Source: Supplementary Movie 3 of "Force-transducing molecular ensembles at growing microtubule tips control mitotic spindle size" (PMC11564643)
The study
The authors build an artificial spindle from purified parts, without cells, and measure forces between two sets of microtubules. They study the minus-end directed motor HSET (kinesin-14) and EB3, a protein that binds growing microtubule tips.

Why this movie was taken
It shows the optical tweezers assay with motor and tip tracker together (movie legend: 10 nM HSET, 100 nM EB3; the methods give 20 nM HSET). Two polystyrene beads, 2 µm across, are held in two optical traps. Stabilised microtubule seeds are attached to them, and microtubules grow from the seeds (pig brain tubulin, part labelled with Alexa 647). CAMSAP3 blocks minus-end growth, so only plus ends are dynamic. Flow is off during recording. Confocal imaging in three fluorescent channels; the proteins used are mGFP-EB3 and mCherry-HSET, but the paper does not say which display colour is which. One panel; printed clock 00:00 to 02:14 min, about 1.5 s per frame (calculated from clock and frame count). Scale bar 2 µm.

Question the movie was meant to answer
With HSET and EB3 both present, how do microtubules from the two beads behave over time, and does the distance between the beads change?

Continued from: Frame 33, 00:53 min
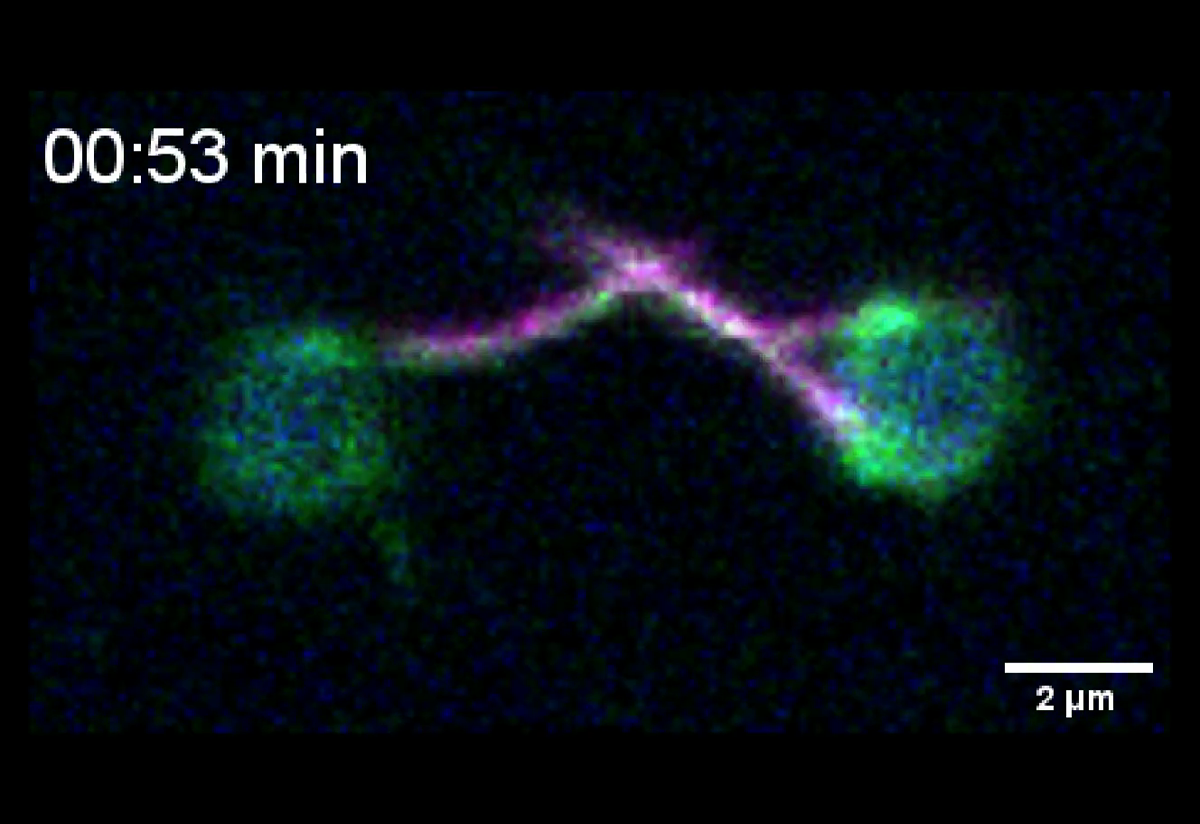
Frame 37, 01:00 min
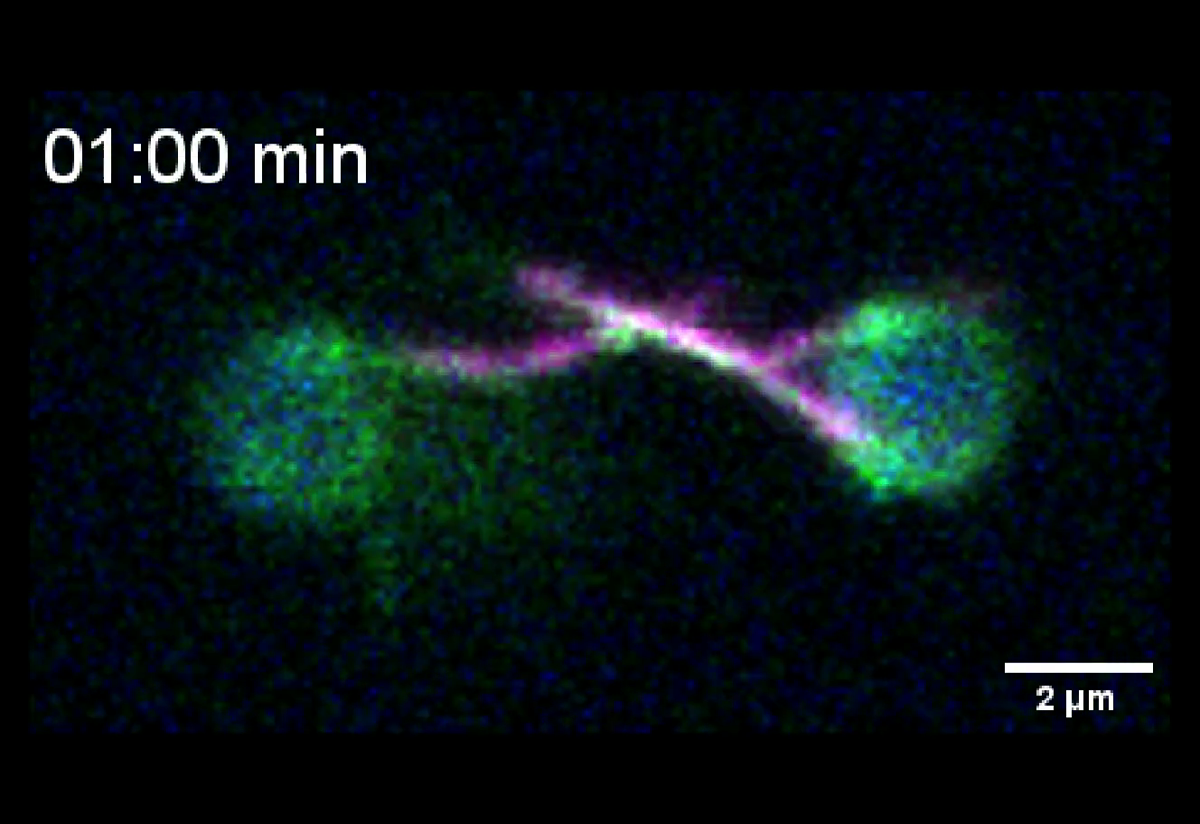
The bridge goes on flattening in one direction, as it has for about 15 s, so HSET sliding remains a good explanation for the creeping contact, but bead rotation now takes a visible share. The peak sinks another 0.6–0.7 µm in 7 s, and the contact closes on the left array's outer patch from roughly 0.6 to 0.2–0.3 µm, again about 40–50 nm/s. The left array's faint free end also seems to project farther beyond the crossing. Both changes move the contact toward the left minus end, assuming plus ends point outward.

The right bundle's free end extends about 1.5 µm past the contact, so the link now lies along the lattices rather than at that tip. This weakens my earlier idea that EB3 holds HSET at the right tip, though EB3 could have helped initial capture.

The left array now dips before rising to the contact, and its bead turns roughly 20° toward the partner, mostly at the end, while the right bead turns about 5°. As the left bead turns, a diffuse haze appears beside it, probably other filaments on that bead lying out of focus. Relaxing bends with slippage remain possible. Bead separation is unchanged.

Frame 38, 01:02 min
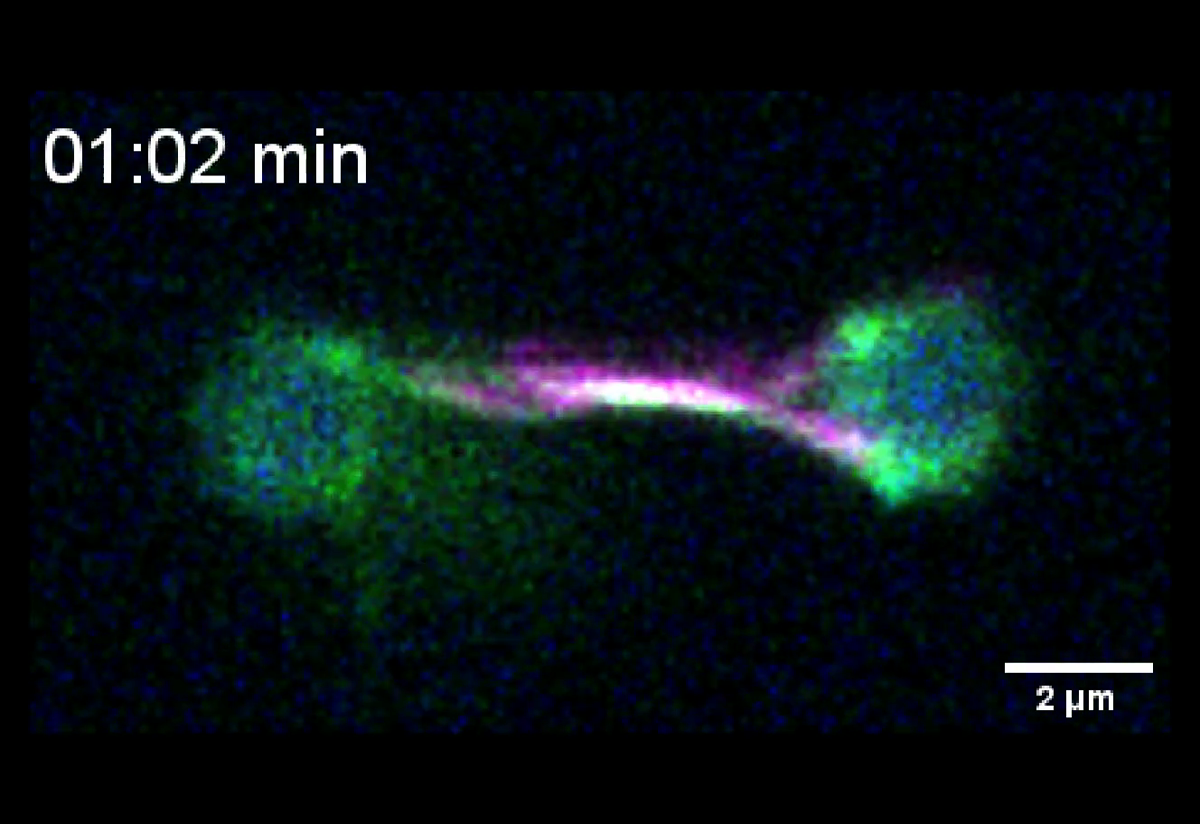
The crosslinked arrays have now zipped side by side, turning an oblique crossing into a nearly straight, probably antiparallel overlap. The right bundle's free end, raised above the left array a moment ago, has folded down about 1 µm to lie almost along it, with only a faint frayed tip still apart. The inner edge of the contact advances roughly 1 µm toward the left bead in about 1.5 s, far faster than the 40–50 nm/s creep. This step is therefore probably thermal bending and bead rotation captured by new crosslinks, rather than motor stepping: the right bead turns about 13° in the same step, swinging its roots toward the bead-to-bead line.

The two signals that mark the filaments are strongest together along roughly 2–2.5 µm. The third signal is strong only on the beads and is not clearly detectable on the filaments, so HSET and EB3 cannot both be shown in the overlap, and two stacked bundles would also add signal. A longer overlap lets more motors work in parallel and aims their force along the bead-to-bead line. The remaining bends near the roots still hold slack, and bead separation is unchanged, so the traps show no clear pull yet.

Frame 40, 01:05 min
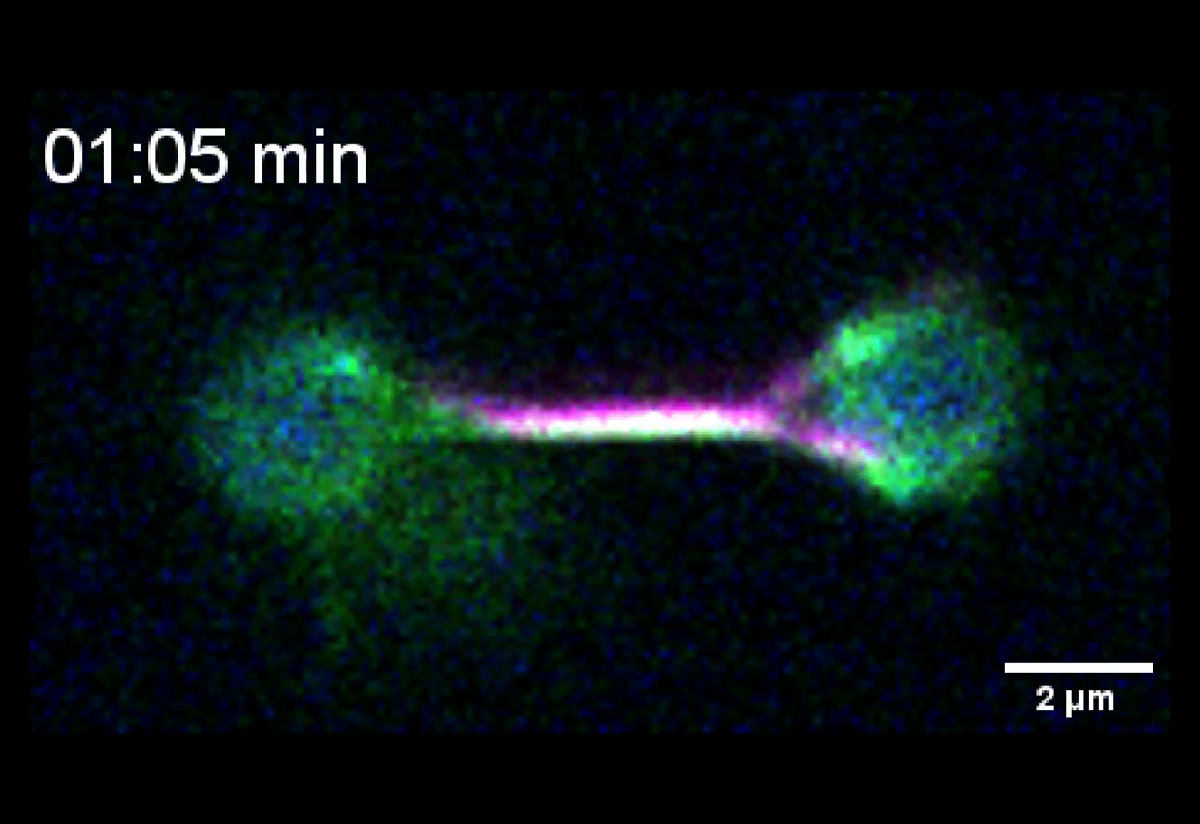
The arrays finish zipping into one straight, probably antiparallel bundle, so HSET now has a long overlap to work on. In 3 s the strongly shared signal lengthens from about 2–2.5 to 4 µm, most of it in the first half. It now runs from the fork of the right roots to about 1.2 µm from the left bead. HSET stepping cannot do this so fast. The left array's known 5 µm length and the right bundle's reach predict an overlap of about 3.5–4 µm, so crosslinks closing along existing filaments are enough, without growth.

The arch has sunk another 0.4 µm, and the middle is nearly straight, as expected when crosslinks stiffen the bundle or motors take up slack. The beads now hold the orientations reached during zipping, the right one about 30° and the left about 35° from those they kept while the bridge was slack, with their roots turned toward the bead-to-bead line. The fainter end of the left array draws back from its bead, from about 0.4 to 0.7 µm. The slight sideways offset between signals is probably channel misalignment, not protein sorting. Bead separation remains unchanged within about 0.1 µm, so straightness is not yet proof of tension.

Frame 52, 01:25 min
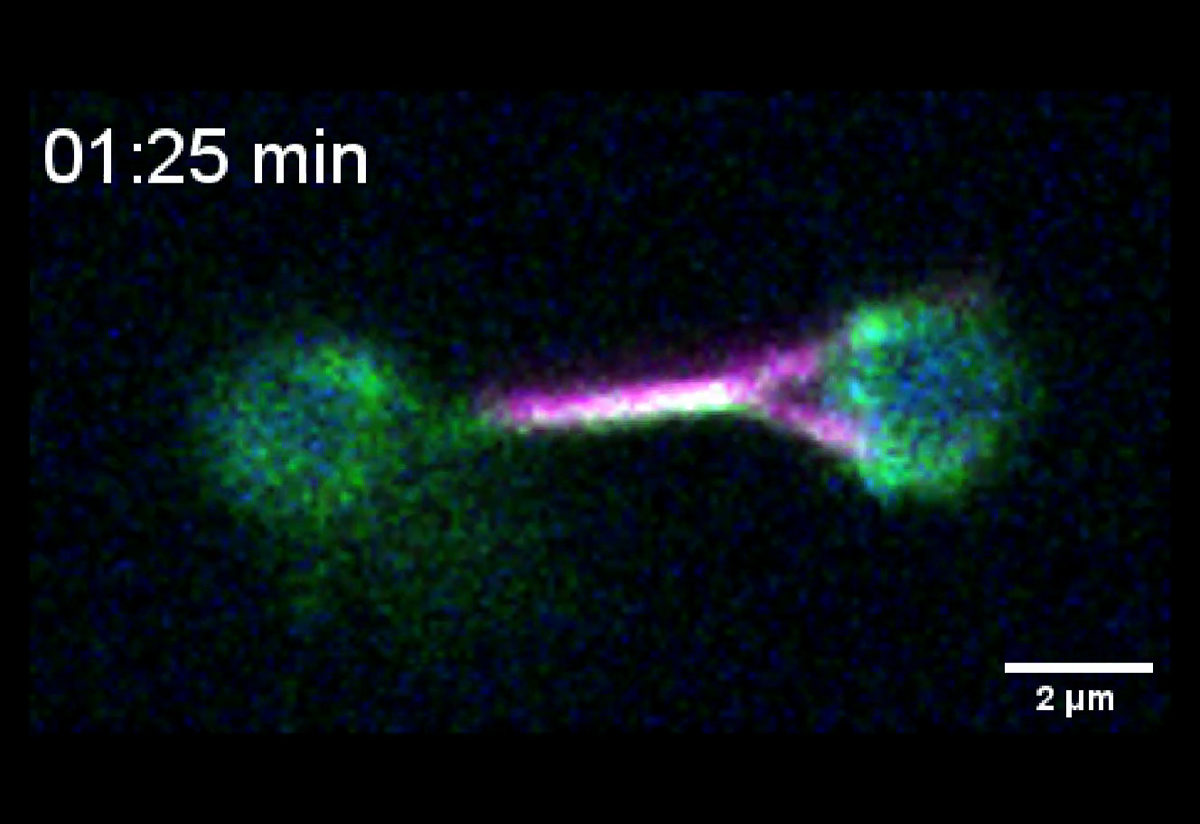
The crosslinked bundle stays joined for 20 s, but the left array is withdrawing from its own bead. Of the two signals that marked this array, one disappears from the stretch beside the bead: its end lies about 0.7 µm from the bead at 01:05, 1.1 µm at 01:12 and 1.4 µm by 01:25. Only a faint strand carrying the other signal still spans the gap, so loss of focus alone is an unlikely cause. Sliding by HSET would carry the left microtubule away from its bead if the anchor had begun to yield, and the early rate, roughly 50 nm/s, is like the earlier creep. The right tips slipping back or shortening, or protein leaving the strand, would look similar.

Against simple inward sliding, the strongly shared signal does not lengthen but contracts gradually from about 4 to 3.5 µm, its inner end withdrawing roughly 0.5 µm from the left bead.

The right roots open into a clearer fork, about 0.3–0.4 µm farther from their bead, which turns back by roughly 10°, while the left bead turns a further 10–15° toward its partner and holds there. Bead separation stays unchanged within about 0.1 µm. From other work, kinesin-14 exerts only sub-piconewton forces between aligned antiparallel filaments (PMC5992172), so a weak pull or push would not move trapped beads visibly.

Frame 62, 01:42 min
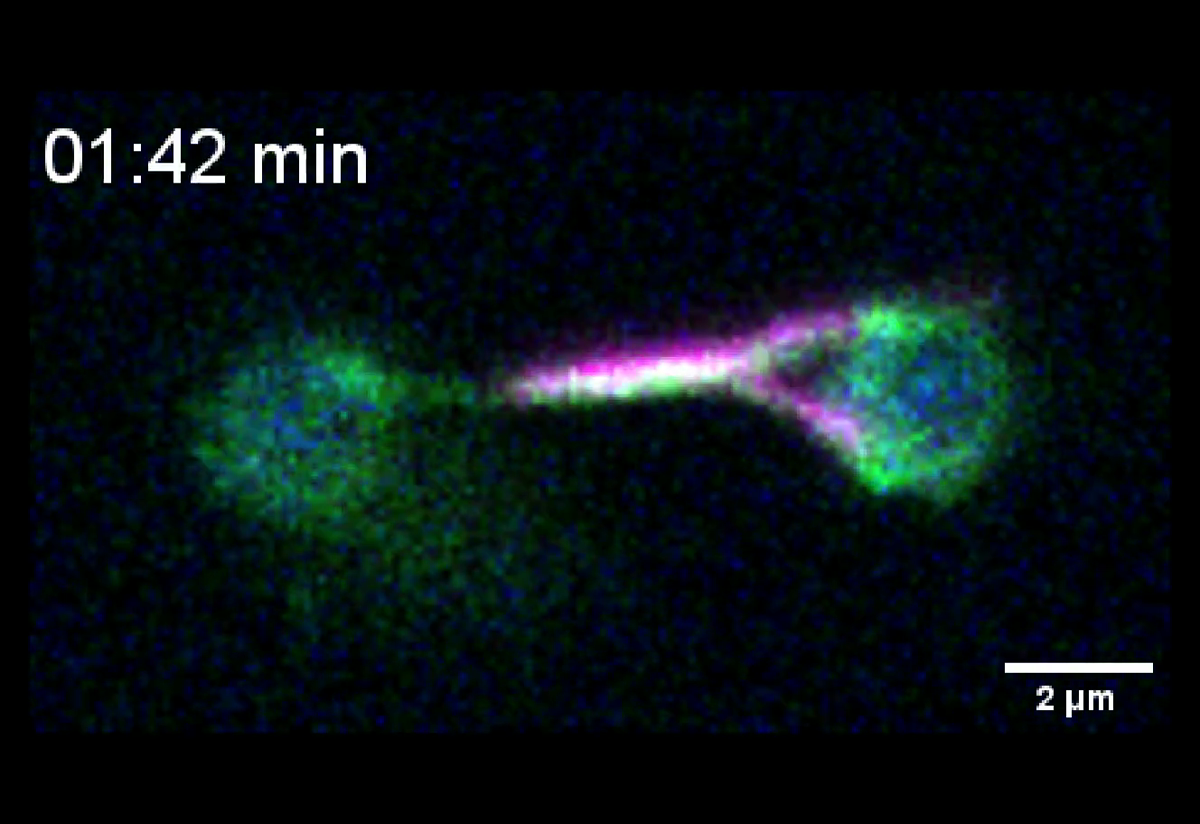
The crosslinked bundle now behaves as a fairly stable tether rather than a contracting one. At the earlier 40–50 nm/s, 17 s of HSET sliding would add about 0.7–0.8 µm of overlap, yet the strongly shared signal shortens only slightly, to about 3.4 µm, and bead separation is unchanged within about 0.1 µm. The left array's withdrawal slows too: its end moves only from about 1.4 to 1.7 µm from the left bead. The faint strand across that gap still carries just one of the two filament signals, so it may be a weakly labelled lattice or seed, and the link to this bead looks thin.

From about 01:33 the fork and overlap lift together by roughly 0.3 µm, and the right roots spread from about 1.3 to 1.8 µm apart at their bead. The right bead turns back by several degrees, but because the roots diverge, in-plane rotation cannot explain everything; the bead may also have spun about the bead-to-bead axis, turning the V into view, or the roots may be peeling apart. The left bead keeps its orientation to within a few degrees, which fits a root held by the tether. The strand meets the overlap at a shallow kink, which a taut link should straighten, so balanced or braked crosslinks fit as well as a stalled pull. A V-shaped particle passes in one frame without joining, probably drifting debris.

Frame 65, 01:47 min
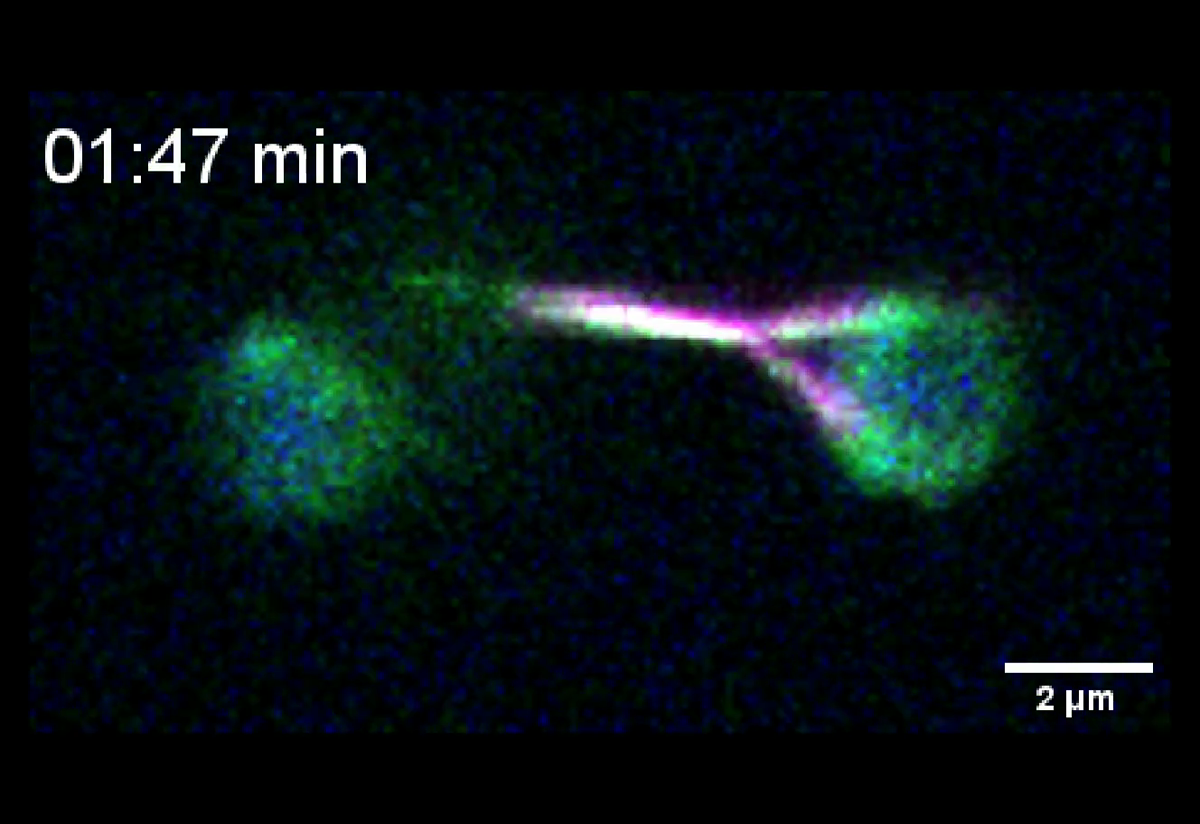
The bridge has probably broken at its left anchor, while the crosslinked overlap survives. The faint strand reaches the left bead until 01:45. By 01:47 the overlap's inner end has swung about 1.3 µm off the bead-to-bead line, trailing a strand of roughly 1.5 µm that ends visibly short of that bead. This length nearly matches the former gap, so the strand probably came off near its seed or bead attachment and stayed held in the overlap. Slipping crosslinks would have left it on its bead instead.

Both beads spring back. The left bead's bright patch turns about 70° away from its partner, past the orientation it had before zipping, and the right bead turns back by about 10°. The haze beside the left bead swings round with the patch, so it probably belongs to that bead's own out-of-focus filaments. This rotational recoil is the clearest sign that the bridge held a load, enough to keep both roots turned toward the axis, although a stiff crosslinked bundle could do so without active motors. An out-of-focus connection is still possible.

Bead separation changes by less than about 0.1 µm, so any recoil along the axis is too small to resolve. In a stiff trap, a few piconewtons would move a bead only tens of nanometres. Rupture could reflect motor load, a weak attachment or light damage.

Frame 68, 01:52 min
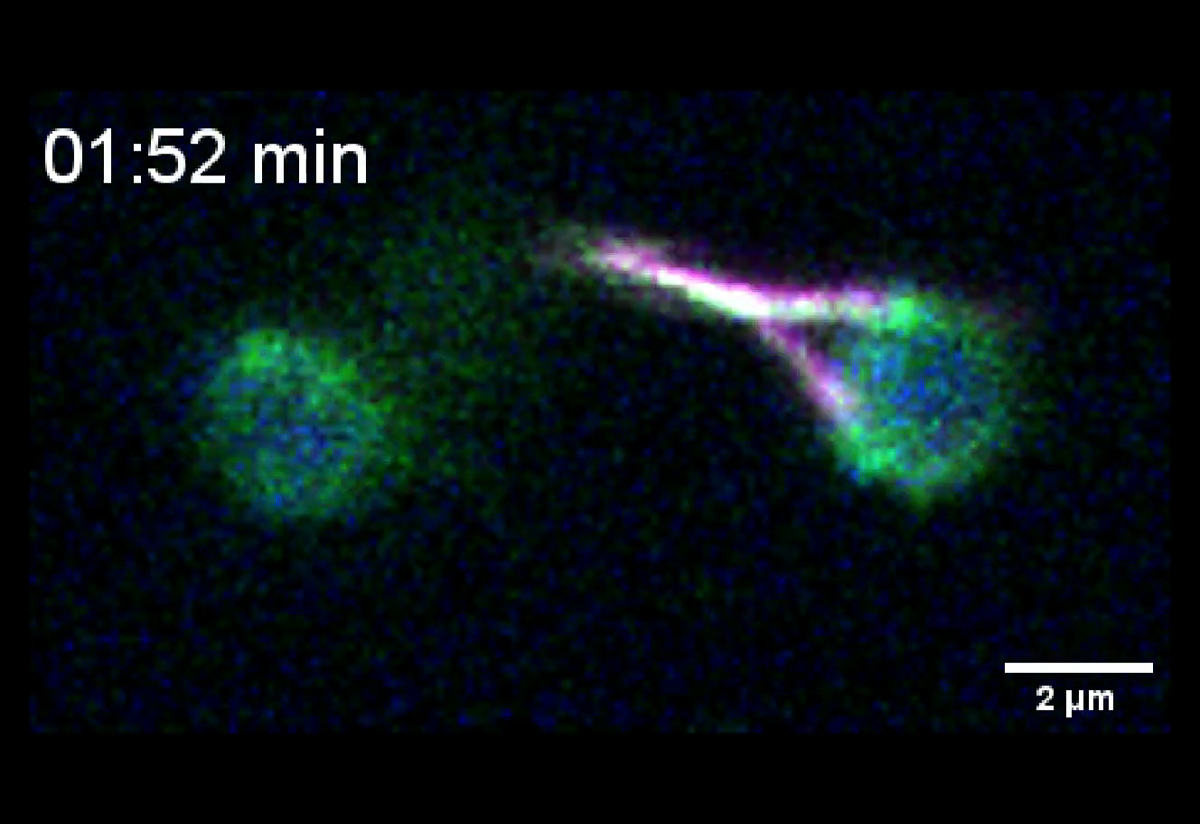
The crosslinked bundle now behaves like a free-ended lever on the right bead, which supports a lost left anchor. Its tilt away from the bead-to-bead line grows unevenly from about 8° to 17° in 5 s, dipping once on the way. Most of the fork's 0.3–0.4 µm lift comes in the last step, probably through slight rotation of the right bead and bending of the roots. HSET pulling against an anchored left microtubule should instead draw the bundle toward that line.

The trailing strand is no longer distinct, and the bundle's far end frays. Sliding at the earlier 40–50 nm/s would draw in only about 0.2 µm, so the strand is more likely swinging or out of focus. The diffuse haze in the gap is probably not the strand but the left bead's own out-of-focus filaments, because it swung round with that bead; a slack, blurred link within it remains possible. In keeping with this, the left bead shows no steady further turn, although a fully free bead of this size should tumble noticeably within seconds.

The brightest shared signal shrinks to about 2.5 µm, but fainter signal still reaches roughly 3 µm, so tip blur could explain this without slippage. The root pair stays joined at the fork, and bead separation is unchanged.

